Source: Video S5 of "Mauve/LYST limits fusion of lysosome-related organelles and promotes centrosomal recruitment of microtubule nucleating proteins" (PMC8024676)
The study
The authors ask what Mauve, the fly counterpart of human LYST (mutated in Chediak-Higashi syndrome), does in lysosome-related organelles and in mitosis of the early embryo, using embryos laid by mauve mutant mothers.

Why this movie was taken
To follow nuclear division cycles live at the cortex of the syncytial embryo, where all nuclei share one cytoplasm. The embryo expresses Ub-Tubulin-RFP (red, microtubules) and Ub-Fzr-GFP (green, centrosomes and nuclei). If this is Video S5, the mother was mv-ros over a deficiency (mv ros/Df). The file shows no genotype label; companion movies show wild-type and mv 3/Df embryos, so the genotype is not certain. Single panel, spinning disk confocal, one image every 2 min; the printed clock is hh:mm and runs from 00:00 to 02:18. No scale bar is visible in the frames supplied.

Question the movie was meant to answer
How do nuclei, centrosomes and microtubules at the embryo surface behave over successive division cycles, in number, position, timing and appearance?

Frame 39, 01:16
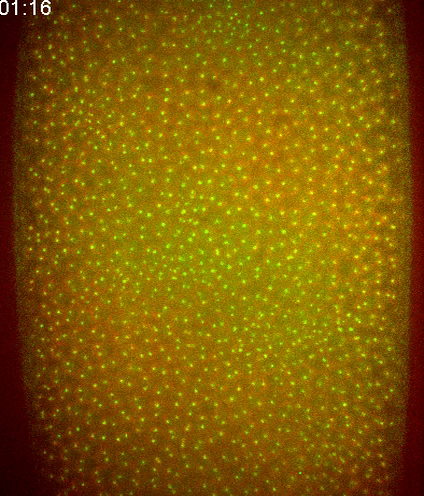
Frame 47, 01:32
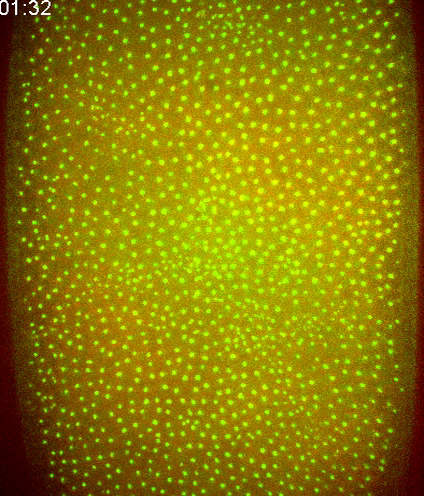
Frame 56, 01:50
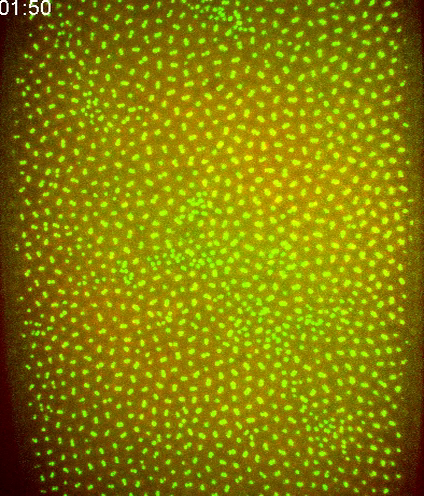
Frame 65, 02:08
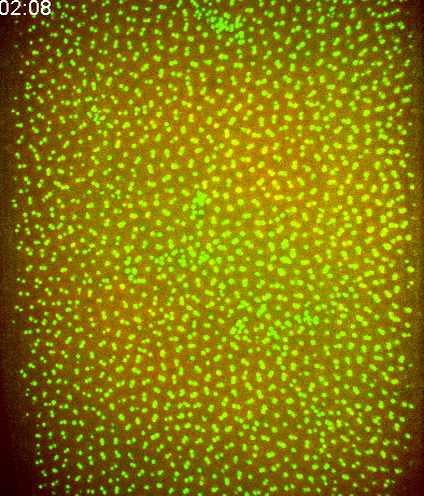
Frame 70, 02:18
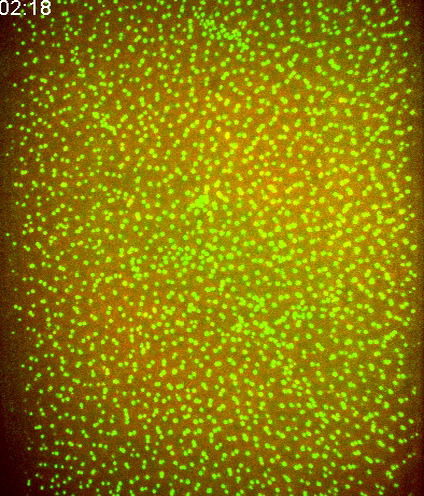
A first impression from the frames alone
Free centrosomes change from spreading apart to gathering together during the long interphase. Seen: at 00:26-00:30 free centrosomes form a fairly even array. At 01:32 they are crowded but separate dots. From about 01:46 to 02:18 one central group contracts into a near-continuous mass and others become strings, while nucleus-associated pairs keep their spacing or open. Known: astral microtubules normally space centrosomes in the syncytium. Inference: the balance of forces on free centrosomes reverses late. Their asters may weaken, minus-end motors may pool them, or ingrowing membranes may herd them. The patches do not all behave alike, which argues against one uniform tissue contraction.

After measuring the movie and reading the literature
Stray centrosome patches loosen, then tighten late
In one mauve-mutant fly embryo, 9 of 10 crowded patches of centrosomes that appear to have lost their nuclei first loosened slightly after the last division and then, in the final ten minutes filmed, shrank more than the surrounding surface, which was shrinking too; the cause is untested.

First, what could not be tested: the wild-type movie ends before this stage, and no membrane, myosin or usable microtubule signal exists at the patches. This is one embryo, and dependence on mauve and mechanism are both open.

In mauve embryos some nuclei sink and leave centrosomes behind. By the last, longest interphase, free-looking centrosomes form crowded patches among a lattice of paired ones. The first reader saw one patch tighten into a mass and proposed that centrosome forces reverse.

The mass is real: its largest merged object grows from 45-61 px (frames 48-56) to 175 px at frame 70. Growth of single dots does not account for this, since isolated dots stay the same size from frame 56 to 70. But green is saturated, the patch was already dense at 01:42, its core fill goes up and down, and splitting of dots could fill it.

I therefore tracked the surface. On average, dense patches expand by about 9% in 01:38-01:48 while the rest does not, then keep pace with it, then shrink by 12% against 5.6% in 02:08-02:18. The last excess lies outside a shift null, holds for two window sizes and two seeding frames and survives correction for position. Patch by patch, 10 of 10 seeds expand more than the rest early, 9 of 10 contract more late, and 9 of 10 do both; 7-8 of 10 are clearly below the rest's lower quartile. Neighbouring seeds are not fully independent; grouped, two of three regions are biphasic.

Against a lasting reversal: net strain over the interphase is not more negative in patches (only 4-6 of 10 seeds), most patches gain no density relative to the lattice, and clumpiness also rises slightly in the lattice. The tightening mainly undoes the earlier loosening.

The late tightening rides on contraction of the whole surface and falls off from patch to ring to far field. I favour late cortical contraction squeezing nucleus-poor spots over attraction private to centrosomes, but this is inference.

In the rosario-type movie mmc7, free centrosomes at the sheet edge also aggregate late by eye; the size counts there are mixed.

The paper reports fallout, free centrosomes and, for Video S5, centrosome chains; Figure 3 stops at cycle 11 and Figure 7 is fixed regrowth. This file is most likely Video S4. The nearest paper opened, on asters in explants, has repulsion that fades at very short range; the timed loosening and tightening in an intact embryo was not found in print.

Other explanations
1. Attraction between free centrosomes, a true reversal of aster forces. For: biphasic strain; aggregates in mmc7; explant work suggests repulsion vanishes, arguably becoming attraction, at very short range. Against: surrounding tissue contracts too; net gathering over the interphase occurs in only 4-6 of 10 seeds; no asters visible. Deciding tests (EB1 imaging, colcemid) cannot be run here. About 0.18.
2. Optical merging by dot growth, saturation or focus. Against as sole cause: isolated dot area is flat (22 px at frame 56, 20 px at frame 70); unmoved frame-58 dots give a largest component of 41 px vs 175 observed; it does not explain tracked strain. For: starting from frame 52 gives 111 px, so early crowding explains much of the look. Sole cause about 0.07.
3. Centrosome splitting filling the patch. For: simulated splitting of every dot gives 278-529 px, more than enough. Against: does not predict tracked contraction; clump counts are unresolvable, so it is not excluded for the clump's appearance. About 0.17.
4. Membranes growing in and herding centrosomes. No membrane marker; untestable; about 0.13, overlapping with the best explanation.

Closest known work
Nearest opened: PMC10911390: nucleus-free asters from gnu embryos, in explants, repel at short range with force tending to zero or arguably attractive at very short distance. Same: free fly-embryo centrosomes and their spacing. Different: ex vivo, strong asters, no late change from loosening to tightening. Left as new: in an intact embryo, the timed loosening then excess contraction of free-centrosome patches, without a mechanism. PMC8024676 (source, opened): same embryos, fallout, free centrosomes and chains; no late strain. PMC5826049 (opened): Kinesin-5 restrains interphase centrosome movement and supports regular spacing; centrosomes there are attached to nuclei. PMC4051582 (opening text in a check, targeted search): uncoupled DNA and centrosome cycles in luna embryos; no matching passage returned. Nine searches found no report of this behaviour; older papers outside PMC could not be read.

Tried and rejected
Nearest-neighbour distances inside the clump: at the resolution limit and saturated. Red channel as an unsaturated substitute: no usable signal. Radial redistribution about the clump: the core fills but Rg is flat, 10.1-12.5 px, partly because neighbouring nuclear pairs enter the window. Ring tracking of single patches with large templates: four other patches 0.81-0.88 and the clump 0.79 vs controls 0.85-0.96 for 01:54-02:18, but no difference for frames 52-64; replaced by field-wide flow. Fill density of the ten seeds over time: mostly flat. Clumpiness in the earlier interphase by the same metric: contrast differs, not comparable, so the claim of an even array at 00:26-00:30 was not quantified. Checks returned no output and are not used.

